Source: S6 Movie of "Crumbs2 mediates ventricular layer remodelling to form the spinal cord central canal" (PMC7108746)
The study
The authors use mouse and chick embryos to study dorsal collapse, the known developmental shortening of the spinal cord lumen from its dorsal side. They look at the cells lining the lumen (ventricular layer) and at the radial glia of the dorsal midline, using fixed tissue, electron microscopy, slice cultures and grafts.

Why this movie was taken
It is a further example of live imaging in unperturbed chick slices, where few cells can be labelled and followed singly. E7 chick spinal cord was electroporated with membrane-GFP (green, outlines the labelled cells; unlabelled cells are dark), sliced at 300 µm, embedded in collagen and cultured for 24 h before imaging. Widefield-type time-lapse, 40x objective, 37°C, deconvolved. Single panel; dorsal is at one o'clock. No nuclear marker is mentioned. Frame interval, total duration and scale are not given, and no clock is printed.

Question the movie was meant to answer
How do individual labelled cells in the dorsal spinal cord change shape, position and contacts with their neighbours over time?

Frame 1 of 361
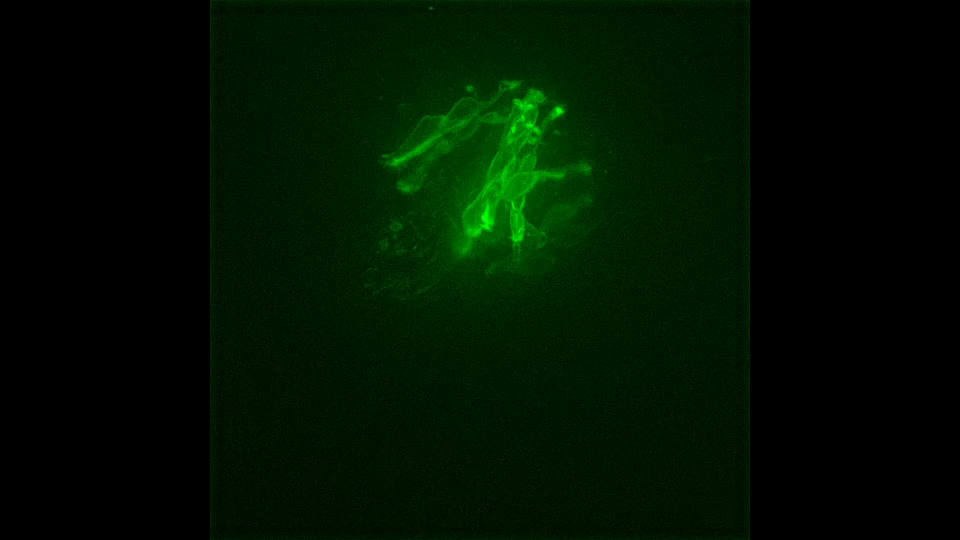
The dorsal ventricular layer is a pseudostratified neuroepithelium. Its progenitors are held at the lumen by apical junctions and send basal processes outward, with cell bodies staggered at different depths. From other work, apical polarity proteins such as Crumbs, together with adherens junctions, keep such cells in the layer, while dorsal midline radial glia stretch long processes toward the pial surface. During dorsal collapse the lumen shortens from its dorsal side, so these cells must rearrange, detach or be lost from the lining. The movie asks which of these individual cells do, and whether neighbours stay attached.

Here a small mosaic of cells carries membrane-GFP among unlabelled neighbours. A crowded bundle of slender cells lies roughly along the dorsoventral axis, their outlines overlapping and their somata bulging at different levels. One cell in the bundle has a plump body and a thin process reaching sideways to a swollen tip. A separate group beside it lies more obliquely, its cells still spindle-shaped and elongated. Bright ends probably mark folded or concentrated membrane at endfeet, but without a lumen or polarity marker I cannot assign apical and basal ends. The cells appear largely intact and polarised; faint rounded profiles ventrally could be out-of-focus cells or fragments.

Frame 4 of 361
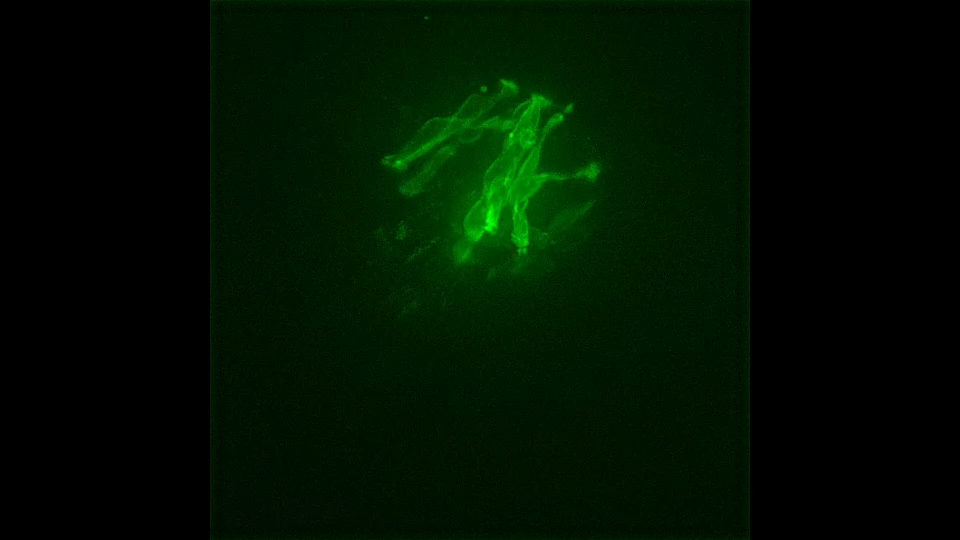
The labelled cells remodel their ends and thin processes while their bodies hold their places, so the mosaic stays together with no clear detachment. The plump cell keeps its position, but its sideways process is thinner and ends in a broader, irregular tip slightly farther out. This probably reflects cortical actin and membrane redistributing between shaft and endfoot, as in motile neuroepithelial processes elsewhere.

At the dorsal end of the bundle, the bright folded membrane has given way to a smoother, tapering cell with a flared cap. Beside it, a blunt bright ending is now a narrow process with a small bead beyond, which could be a thinning neck or a pinched-off fragment. In the oblique group, the lower cell now appears as a shorter, blunt rod, though whether it retracted is unclear. A change in focal plane or slice tilt could explain part of this, since fainter ventral profiles changed too.

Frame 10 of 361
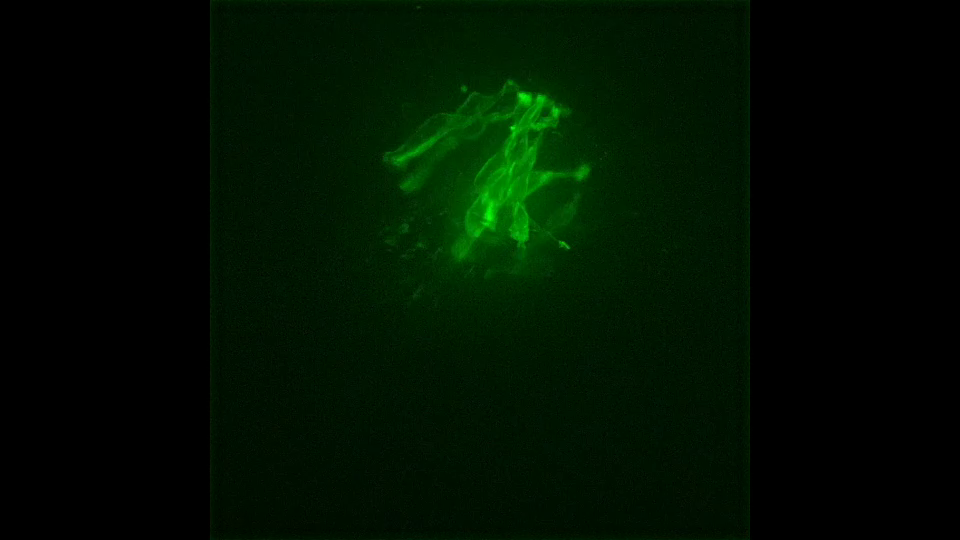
The cells are still reshaping their ends much faster than they move their bodies. At the dorsal end of the bundle, the beaded process first rounds into a bright, ring-like ending, then gives way to a cluster of several compact bright endings. The separate bead is no longer distinct, which weakens the idea that it was a pinched-off fragment. Membrane is probably gathering there in folds or blebs as actomyosin contracts the tips, although cells shifting through the focal plane could also bring endings together.

The plump cell keeps its sideways process, which is now shorter and thicker, with a rounder tip, so the earlier thinning was reversible. Near the bundle's ventral end, a hair-thin process with a bright, irregular tip now runs away from a short cell. It resembles a neurite with a growth cone, but its parent cell is uncertain. The oblique cells stay elongated, and I see no clear detachment.

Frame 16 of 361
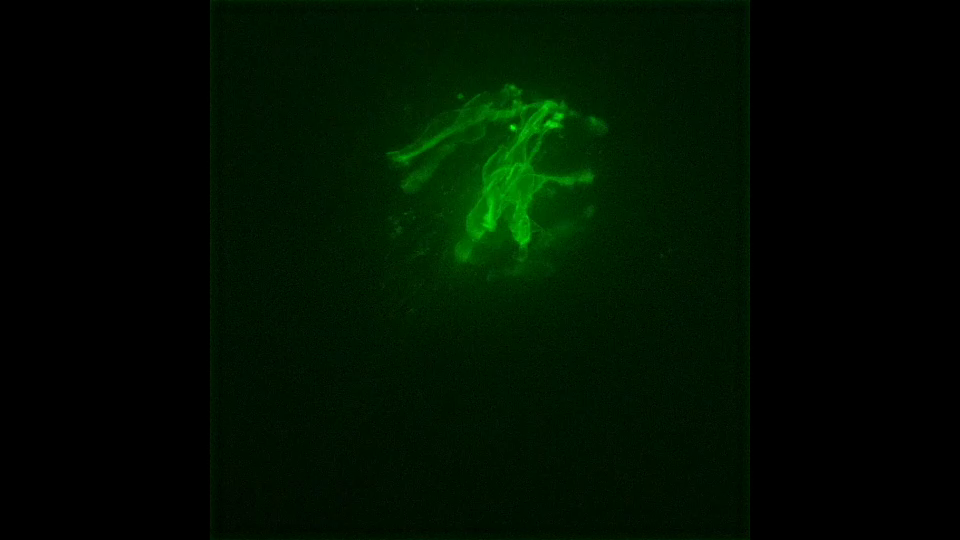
The cells now extend some ends and withdraw others while their bodies stay in the bundle, so each tip seems to be controlled separately. One ending in the dorsal cluster moves away from its neighbours as a swollen tip on a curved neck. It then lies farther out and fainter, with only a tenuous link back. It could be extending, losing its neighbours' contact or leaving the focal plane, so I would not call it detached. The nearby oblique cell's tip rounds into a knob and then becomes ruffled, consistent with cortical contraction followed by relaxation.

The hair-thin process loses its bright tip and shortens in steps until barely traceable. It probably retracted, making it a transient exploratory process rather than a growing axon. The plump cell's sideways process lengthens slightly as its tip narrows, while the adjoining mid-bundle region becomes broader and smoother. That may be a soma shifting or swelling, but without a nuclear marker I cannot infer nuclear migration or mitotic rounding.

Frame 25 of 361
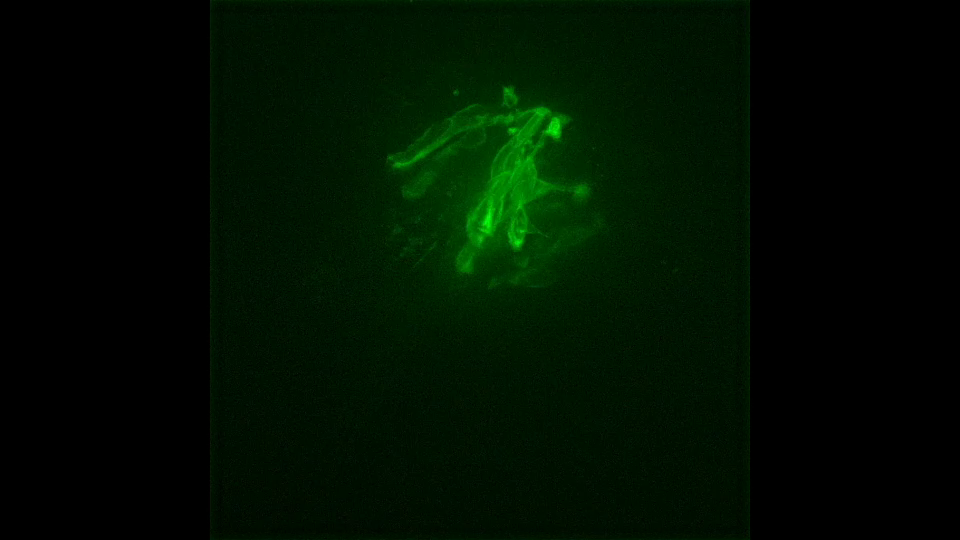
The cells keep withdrawing and rebuilding their ends while the bundle stays together. At its dorsal end, the outlying swollen tip disappears quickly, leaving a short, faint stub, and a compact, angular ending later brightens beside the bundle. The likeliest reading is a transient protrusion that was pulled back and folded, although loss of focus could also remove it. In the oblique group, the ruffled end narrows, forms a small loop and then an angular cap that now looks separate from the shaft; a thin or out-of-focus neck may still join them.

The plump cell's sideways process now tapers from a broad, cone-shaped base to a thin shaft with a rounded tip. Cytoplasm may be entering its base, or tension may be drawing the body out. The body looks more elongated, which argues against mitotic rounding. A fine spike persists on the short ventral cell, making that cell the probable parent of the earlier hair-thin process, which evidently retracted only partly.

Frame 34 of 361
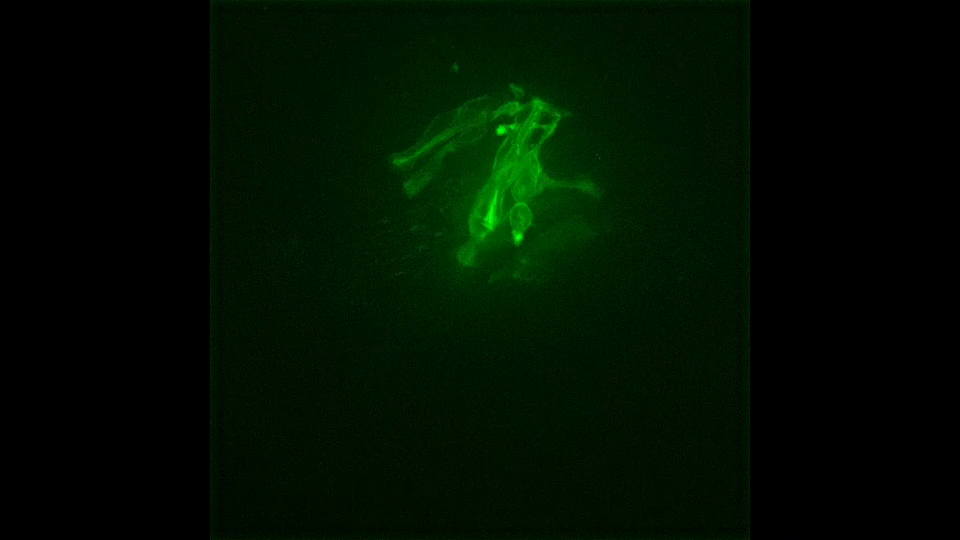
The short ventral cell rounds up while its neighbours keep remodelling their processes. Its slender body widens steadily into a smooth oval, its side spike shrinks to a small point and then disappears, and membrane-GFP concentrates at its ventral tip. Cortical tension has probably risen as the cell withdrew the spike. Early mitotic rounding, a nucleus moving into this part of the cell, or loss of attachment could all produce this shape, and no division is visible.

At the bundle's dorsal end, the compact angular ending opens into thin strands joined by a crossbar, and a bright bead swells on the opposite side, so folded membrane there is still being redistributed. The plump cell's sideways process loses its round tip and becomes a longer, flared extension. That switch was abrupt and coincided with changes elsewhere, so refocusing may contribute. The oblique group's cap briefly appeared joined to the nearby endings, which weakens the case that it had detached.

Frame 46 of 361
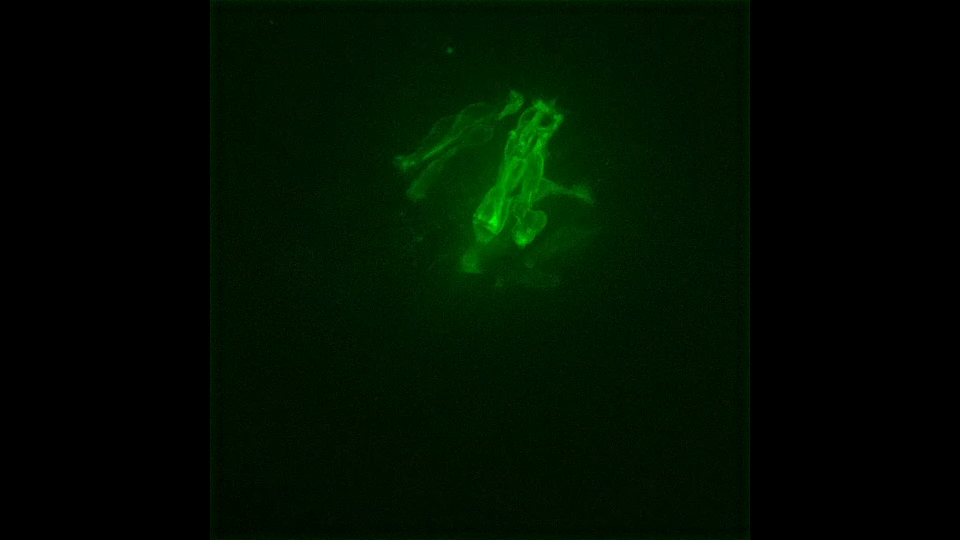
The short ventral cell does not keep rounding, so its oval shape now looks less like mitotic entry. It lengthens into a pear shape continuous with the bundle above, then broadens and pushes a blunt lobe to one side, keeping a thin, kinked connection dorsally. The bright membrane at its ventral tip spreads out and dims. Probably the cortex weakened or released on one side and pressure drove cytoplasm outward, though a nucleus moving through the cell would also bulge it. I see no cleavage into two daughters and no separation from the bundle.

At the bundle's dorsal end, the bright bead shrinks to a spike and then a small point, while folded membrane reopens into a ladder of loops, so those swellings were temporary. The oblique group's two end pieces curl together into one angular cap on a faint neck, further evidence against a lost fragment. The plump cell keeps its flared sideways process, while the adjoining mid-bundle region slims, consistent with shifting somata.

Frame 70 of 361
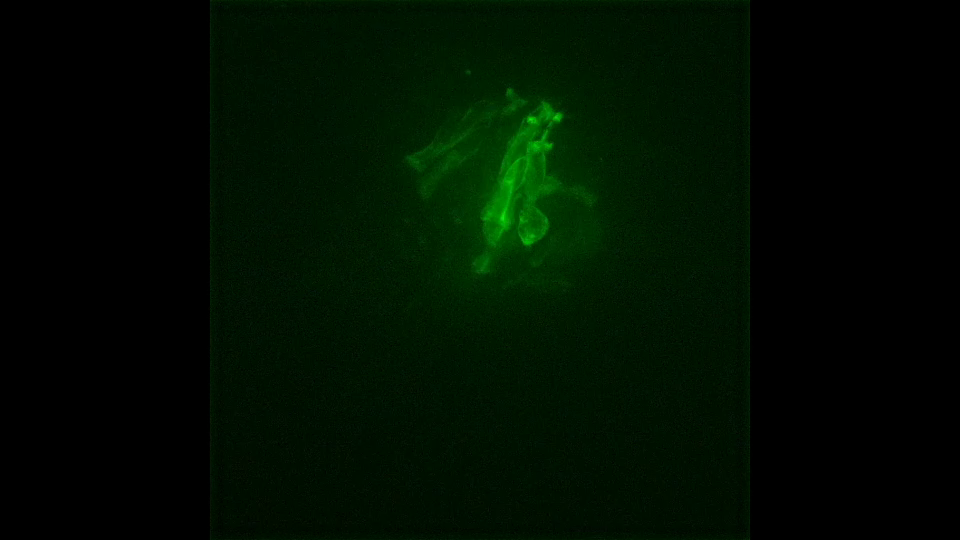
The short ventral cell takes its side lobe back in and rounds up again, so the bulge was a reversible shape change. The lobe first broadens into a corner, then shrinks as the cell becomes a smooth teardrop with a narrow dorsal neck against the bundle. Cortical tension has probably evened out, pushing cytoplasm back into the body. Mitotic rounding is possible again, but the cell keeps its pointed ventral end and does not divide.

At the bundle's dorsal end, knots and loops keep forming and dissolving, but one change lasts longer. A bright bar settles across the dorsal end of the cell beside the plump one, and a thin, beaded strand comes to link it to the outer tip. This cell may be drawing its body ventrally while a stretched process stays anchored, an early step that could lead to detachment, though the strand could belong to a neighbour.

The oblique cells turn slightly more upright as their ventral ends edge toward the bundle, so whole cells do move, only slowly. They and the sideways process dim but persist, which bleaching or a change in depth explains better than retraction.

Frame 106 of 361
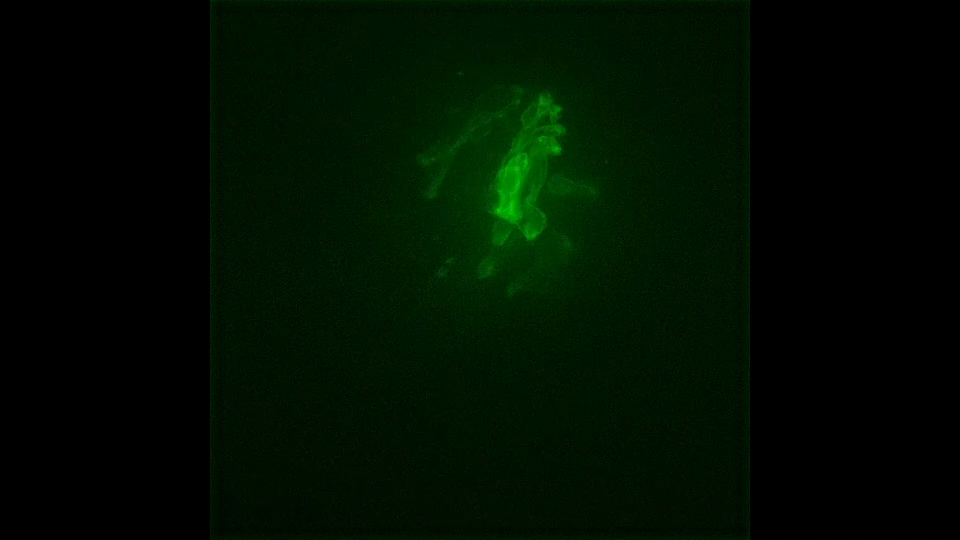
The short ventral cell rounds almost into a sphere and largely keeps that shape. It is a smooth ball on a dorsal stalk for most of the interval, then turns slightly kite-shaped and overlaps the bundle, with no cleavage or daughters. Sustained cortical tension or a nucleus lodged near the ventral end would fit; mitotic arrest cannot be excluded without a nuclear marker.

At the bundle's dorsal end, the strand linking the bar to the outer tip is soon gone and the membrane there fans into several blunt endings. I therefore withdraw the suggestion of an early step toward detachment there. The overlapping bodies below become broader and more compact above a bright, straight ventral edge, probably as somata shift along their processes.

The plump cell's sideways process shortens and broadens at its base, and a soma-like oval with an outward-pointing tail then comes to lie just beside the bundle, across a dim gap. A cell body may be slipping sideways out of the bundle, which would be the best candidate so far for a cell leaving. It is faint, so a neck at another depth or a deeper neighbour could look the same. The oblique cells thin to fine strands while their ventral ends keep closing on the bundle.

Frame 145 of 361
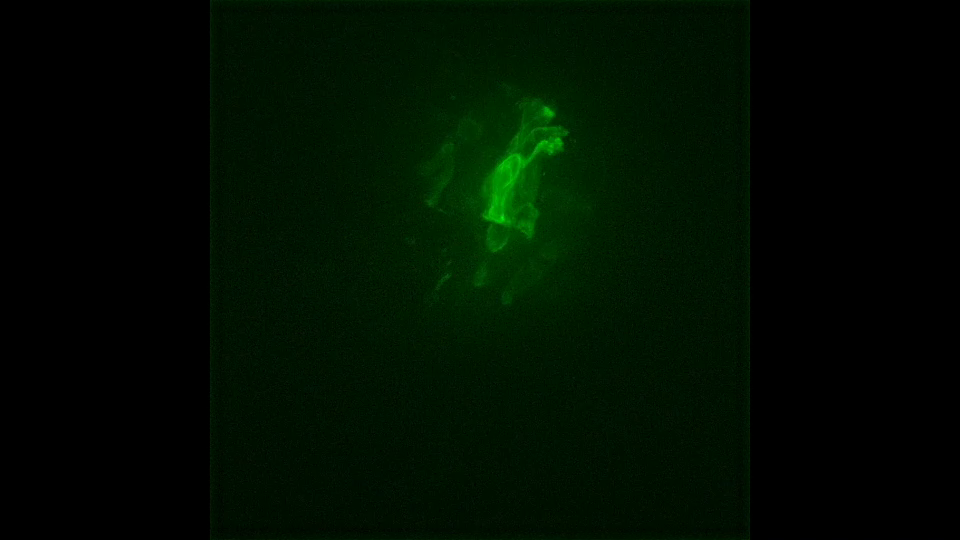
The bright cell in the bundle now shows itself as a single elongated body with its own dorsal process, while its flat ventral end stays put. The fanned membrane separates into three blunt fingers, and the lowest proves to be joined to this body by a thick, bright neck. The neck runs nearly straight, kinks sharply and partly straightens again, while its tip swells into a lobed knob. The cell is probably moving cytoplasm and membrane along an anchored process. The lasting ventral edge could be a broad, actin-rich foot, though without a polarity marker I cannot call it apical.

The short ventral cell stays plump and rounded through most of the interval, then shrinks and flares into a waisted shape with a bright, uneven ventral rim. Its contents may have moved dorsally; again no daughters appear. The tip ventral to the flat edge fills into a clear oval.

The oval profile beside the bundle keeps its outline for a while and then fades almost completely, by moving away or leaving the imaged depth. The oblique cells turn more upright. Their dorsal strand briefly reaches the bundle's tip, breaks into faint beads and is mostly replaced by a rounded profile that stops short of it, so this dorsal contact weakens or passes out of view.

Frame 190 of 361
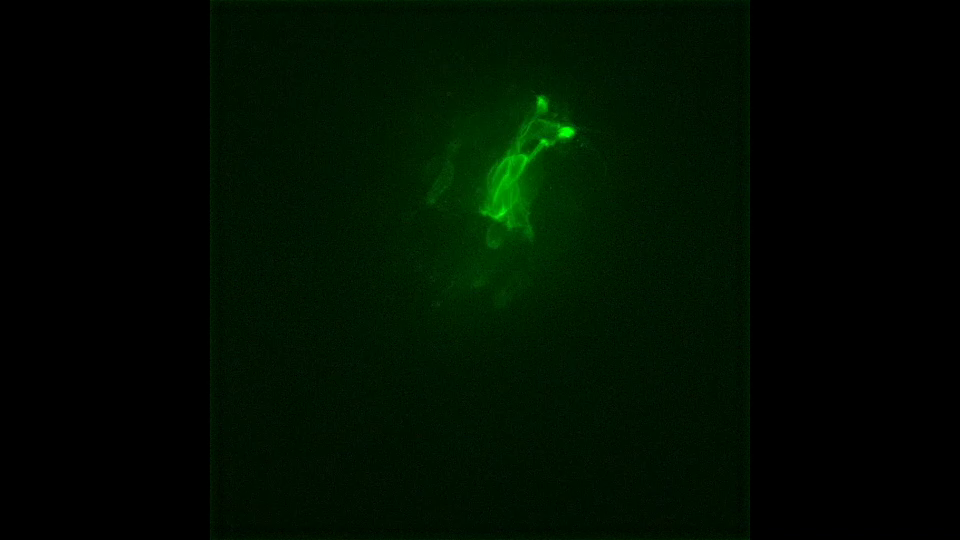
The bright cell repeatedly pulls in and re-extends its dorsal process while its body and flat ventral foot hold position. The knob reaches the outer tip, collapses into a short ruffled stump near the body, stretches out again as a thick neck, then shortens into a club. It ends as a thin, straight neck with a small bead just short of the bright outer tip. Actomyosin contraction alternating with membrane re-extension is probably driving this, so my earlier idea of steady filling was too simple. A neighbour's arched process often shares the outer tip, so which cell owns the bright tip is uncertain.

The dorsalmost finger does change progressively: its broad veil narrows to a slender stalk with a compact knob, perhaps by gathering its membrane. The short ventral cell thins from its waisted shape to a tapered tail without dividing, and the oval ventral to the foot shrinks and dims, through retraction or loss of focus.

One oblique cell gathers into a bright, plump body at its ventral end, while the strand above it almost disappears, and then draws out into a slender spindle again. Because that end brightens as it rounds, this is probably a real movement of the soma to its foot and back, as in interkinetic nuclear migration, rather than loss of focus alone. No daughters appear.

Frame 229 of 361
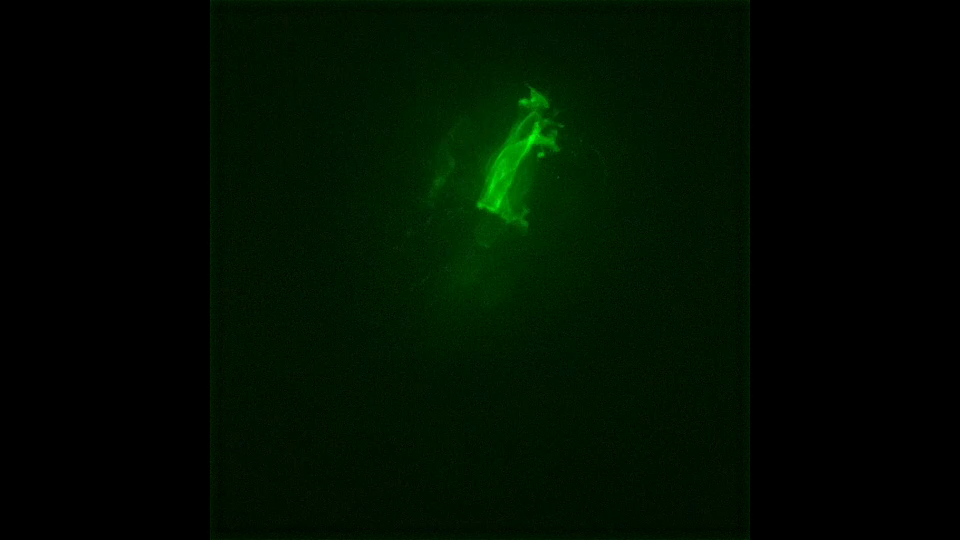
The bright cell keeps its ventral foot in place while it reworks its dorsal process, and its body then stretches into that process. The thin neck first ends in folded knobs. One swells close to the body, another lies farther to the side, and they give way to a ragged club. By the end, the body's rounded dorsal shoulder has become a long taper with short, branched endings. Contractile folding and renewed protrusion probably continue, with cytoplasm or the nucleus now moving dorsally; membrane-GFP cannot separate these.

Along the ventral edge, the short ventral cell draws its tail up until its end lines up with the bright cell's foot, without dividing. This could be a shared, junction-held surface, but overlap in depth could also align them.

The oblique cell's foot repeatedly puts out fine, short-lived filaments, some pointing along the row toward the bright cell's foot. They resemble the lateral protrusions and filopodia of chick endfeet, which touch non-neighbouring cells (PMC8995095), and would make this ventral end probably apical; no contact is resolved.

The dorsalmost finger's knob spreads into a spiky cap on a faint stalk, so its earlier narrowing was reversible. The ventral oval persists, then fades.

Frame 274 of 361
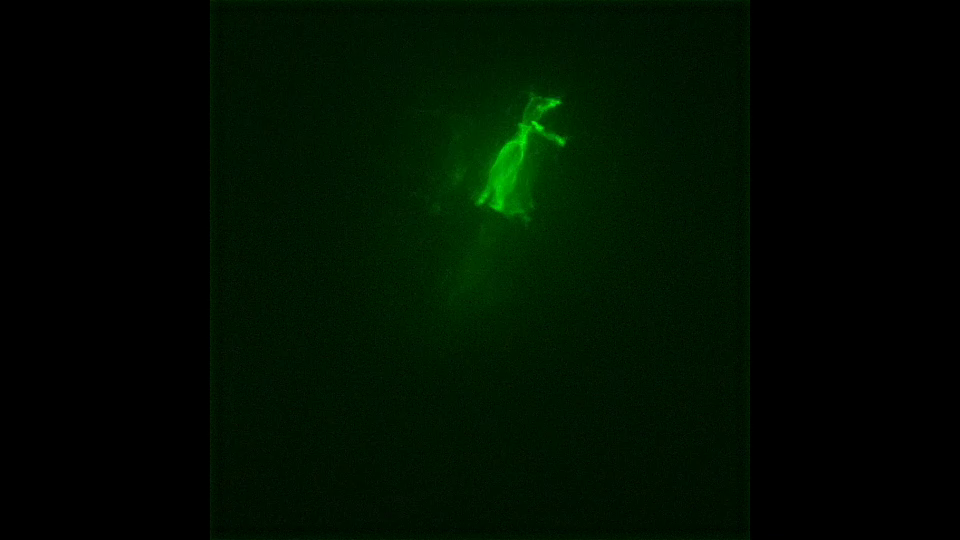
The bright cell gathers its body back toward its ventral foot and draws its dorsal end into a distinct neck, so the dorsal shift I suggested earlier was temporary. Its ragged club first folds close to the body. A bright wedge then forms there and gives way to a rounded shoulder with a narrow neck above it. The nucleus and cytoplasm have probably moved ventrally while the neck contracted, though membrane-GFP cannot show which moved.

A straight side process with a swollen tip replaces the club and persists, so this ending is steadier than the earlier folds. The dorsalmost finger stays more restless, flaring, shooting out with two bright knobs, then shortening again. Both now meet near the neck, as either branches of one cell or overlapping neighbours.

Along the ventral edge, a small foot becomes separable from the bright cell's foot, so the edge contains several endings. They still roughly align, which fits shared anchorage, and I see no detachment. The ventral oval and oblique cells fade, possibly out of focus.

